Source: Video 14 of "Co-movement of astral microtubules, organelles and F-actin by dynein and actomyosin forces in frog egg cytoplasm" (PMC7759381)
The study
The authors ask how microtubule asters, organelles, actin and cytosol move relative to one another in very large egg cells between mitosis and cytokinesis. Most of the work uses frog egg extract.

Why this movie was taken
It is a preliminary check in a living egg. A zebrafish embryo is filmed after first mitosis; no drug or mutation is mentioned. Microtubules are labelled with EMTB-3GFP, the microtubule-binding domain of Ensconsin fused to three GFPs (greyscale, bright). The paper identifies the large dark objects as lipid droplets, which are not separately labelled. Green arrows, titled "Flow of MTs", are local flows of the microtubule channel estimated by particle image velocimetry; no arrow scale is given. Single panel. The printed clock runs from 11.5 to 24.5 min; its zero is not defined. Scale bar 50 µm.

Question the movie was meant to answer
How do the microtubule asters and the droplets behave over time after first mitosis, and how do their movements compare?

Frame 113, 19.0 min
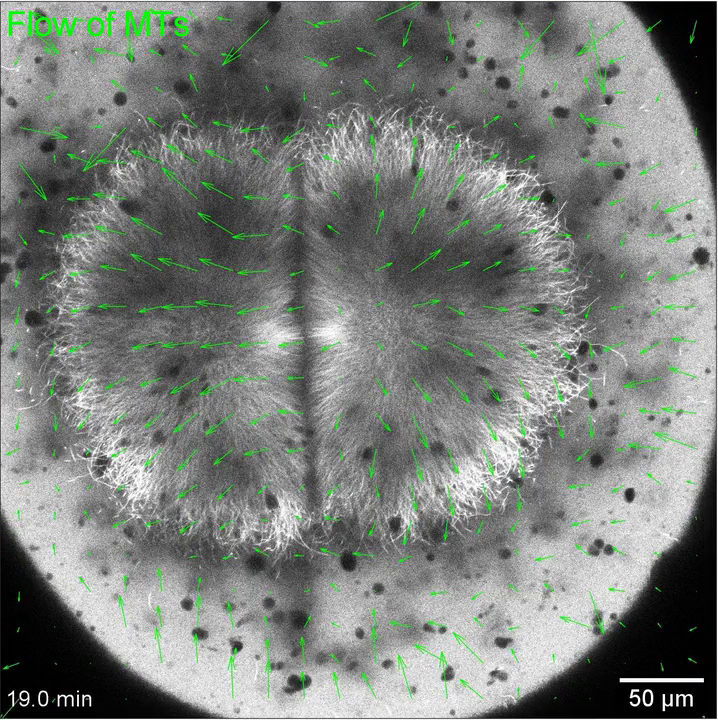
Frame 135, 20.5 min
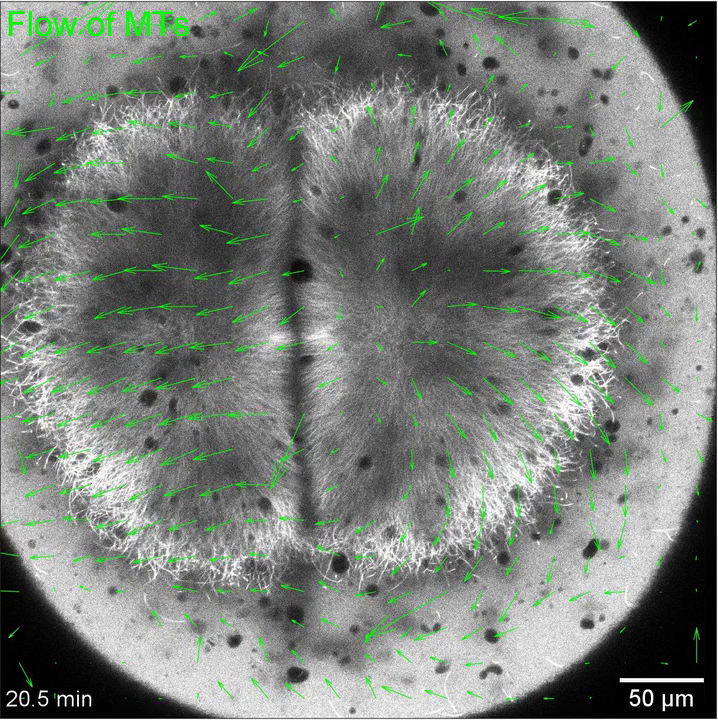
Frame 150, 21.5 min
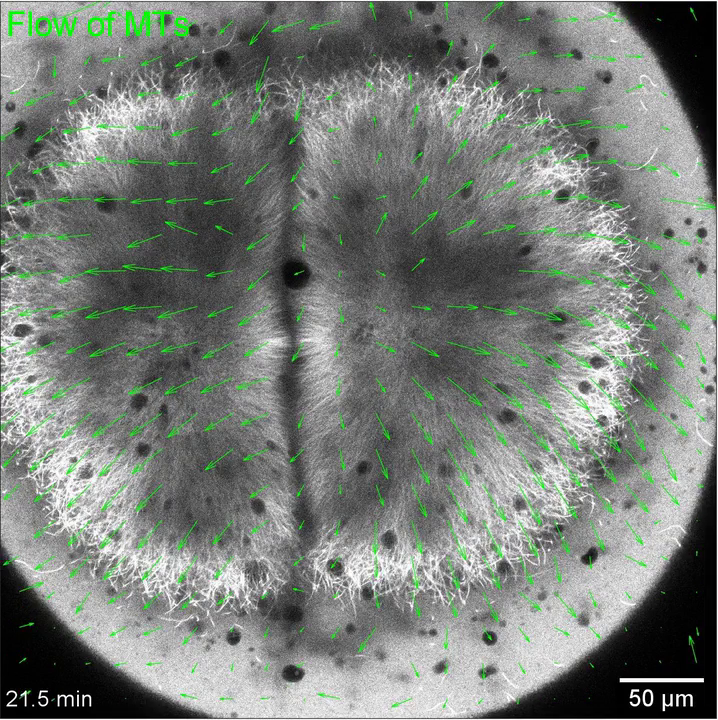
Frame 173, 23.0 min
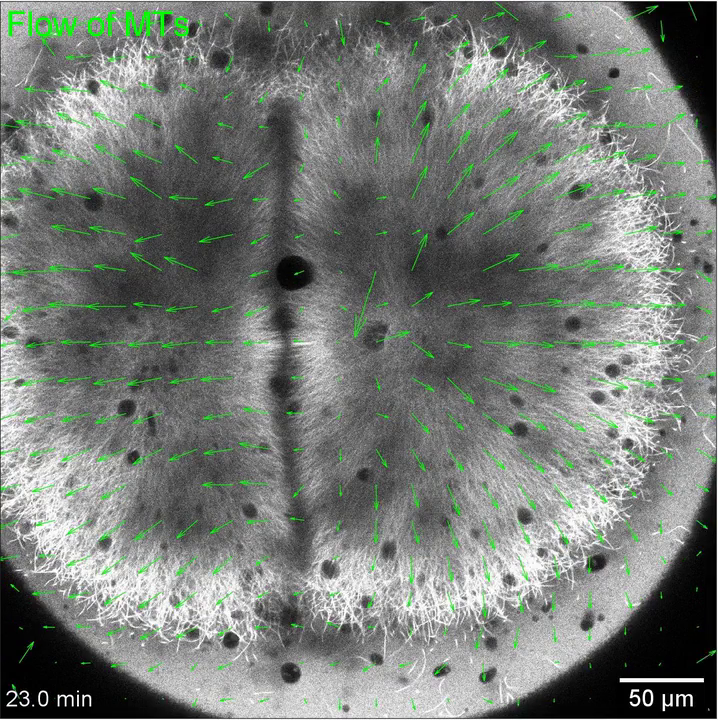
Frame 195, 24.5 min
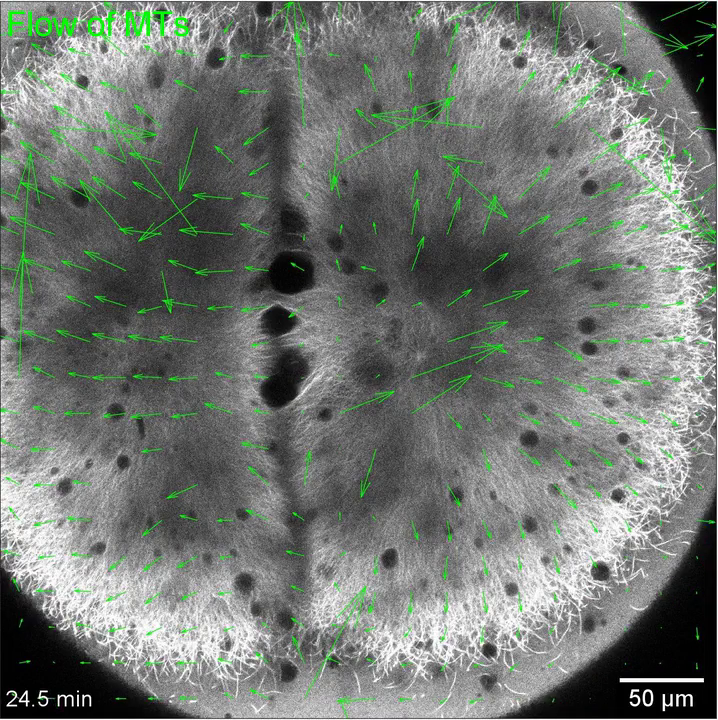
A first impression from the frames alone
Aster contents stretch mainly along the spindle axis although the rim grows similarly in both directions. By the earlier tracking, droplet speed rises with distance from the seam by about 3% per minute along the axis and about 1% per minute across it, while rim growth is similar both ways. Internal motion is therefore uncoupled from front growth. Aster separation or force from the seam may set the flow, instead of radial pulling in proportion to aster length. Few droplets were tracked in the upper half and only one plane was filmed.

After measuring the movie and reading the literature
Axial stretch lies near the seam, not throughout
In one dividing zebrafish egg the stretch along the spindle axis is concentrated in the part of the two microtubule asters nearest the midline; farther out the contents move along that axis at nearly constant speed while still spreading sideways.

After the first mitosis of a zebrafish egg, two asters fill the cytoplasm and carry droplets outward. The first reader proposed that their contents stretch mainly along the spindle axis although the rim grows alike in both directions, and that separation or seam force sets the flow. The movie cannot test force: there is no cut, drug, lone aster or depth series.

The pooled numbers reproduce in the one embryo filmed. Droplets give 2.8 %/min along the axis and 1.4 across it, microtubule texture 3.4 and 2.0, with a tracker that recovered a known warp. Earlier, at 18.5-20.5 min, droplets show no clear difference. The rim advances at 13-16 um/min in 9 of 10 directions, faster than the contents (median about 4.4 um/min), so front growth is distinct from internal movement.

The pooled number hides where the stretch lies. Fitted one aster at a time, 7 of 8 fits cannot separate the two directions, although the axial value is the larger in 7 of 8. Next to the seam the axial gradient is steep, about 6 %/min on the right and 3 on the left. In the outermost band it is not distinguishable from zero in 2 of 2 asters, while sideways spreading continues at 3.3 and 1.2 %/min; the intervals are separated only on the right. Stretch is therefore concentrated near the seam.

Several measurements limit this. Right-hand droplets keep speeding up over three wide distance bins, unlike the texture there, and the pooled intercept is not positive. A sharp jump at the seam is small, and a modest axial excess remains after allowing it. The right aster is fitted better by an anisotropic radial flow. So the asters do not part as rigid blocks: the material beside the seam really is drawn out. Left-right differences may come from the plane, since only the right nucleus is clearly visible.

In frog extract, one pair in Video 2 shows two speeds joined by a broad change at the zone, with slowing towards the leading edge, as the source paper reports. A preprint already describes velocity plateaus spanning each aster and inward midplane flow in extract, with similar flows in medaka. What remains is a map of strain by zone in one zebrafish embryo; the original 2010 paper could not be opened. It is a modest new case of a known pattern.

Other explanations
(1) Uniform axial stretch of about 3 %/min through the asters: for, pooled fits, right-hand droplet bins (1.15, 3.62, 6.29) and near-zero pooled intercept; against, outer bands of both asters and per-aster fits. About 15%.
(2) Two nearly rigid asters with a sharp step at the seam: for, a calculation with +/-3 um/min and no strain gives a pooled 2.70 vs 0.00; against, the fitted step is only +/-0.86 and the intercept is not positive. About 5%.
(3) Each aster simply spreads radially with saturating speed about a centre in the plane, and the seam ramp is its geometry: for, the radial fits; against, right-hand anisotropic fit is better and the left anisotropic fit is degenerate. About 20%, overlapping with the best reading.
(4) Optical section: the right nucleus is in plane and no clear left one is seen; left-right difference (7.3 vs 2.6) may be tilt or a moving seam. Likely contributes, not measured.
(5) Length-dependent pulling: not excluded by these data.
(6) Drift or tracker bias: removed per frame and checked by the warp; unlikely.

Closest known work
Nearest opened: PMC13640693 (passages; 2026 preprint). Same: beads in frog extract show two velocity plateaus of about 5 um/min along the separation axis, each spanning an aster radius, with inward flow along the midplane; outward and inward flows also in medaka, and it cites similar flow of zebrafish mitochondria. Left as new: the zone-by-zone axial and transverse gradients in this one zebrafish embryo, including sideways spreading of the outer aster; no such map was in the passages read.
PMC7759381 (source, opened): co-movement and extract maps; the leading edge slows in extract.
PMC12979205 (opened): zebrafish partitioning; no strain in the passages read.
PMC5207775 (opened; abstract): asters expand as travelling waves, consistent with a front distinct from flow.
PMC3031131 (original zebrafish paper) and PMC3690567: not in the open collection, so a prior report there cannot be excluded.

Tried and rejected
Sharp step at the seam as the whole explanation (step only +/-0.86 um/min; intercept not positive): rejected, and this narrows my own first reading. Uniform affine strain shared by both asters: disfavoured, not excluded for right-hand droplets. Drift, repeated frames and arrow overlay as causes: handled by collapsing repeats, per-frame translation, masking and the warp control. Left-aster anisotropic radial fit: degenerate, not used. Printed arrows were not used as data. A lone aster was not measured.

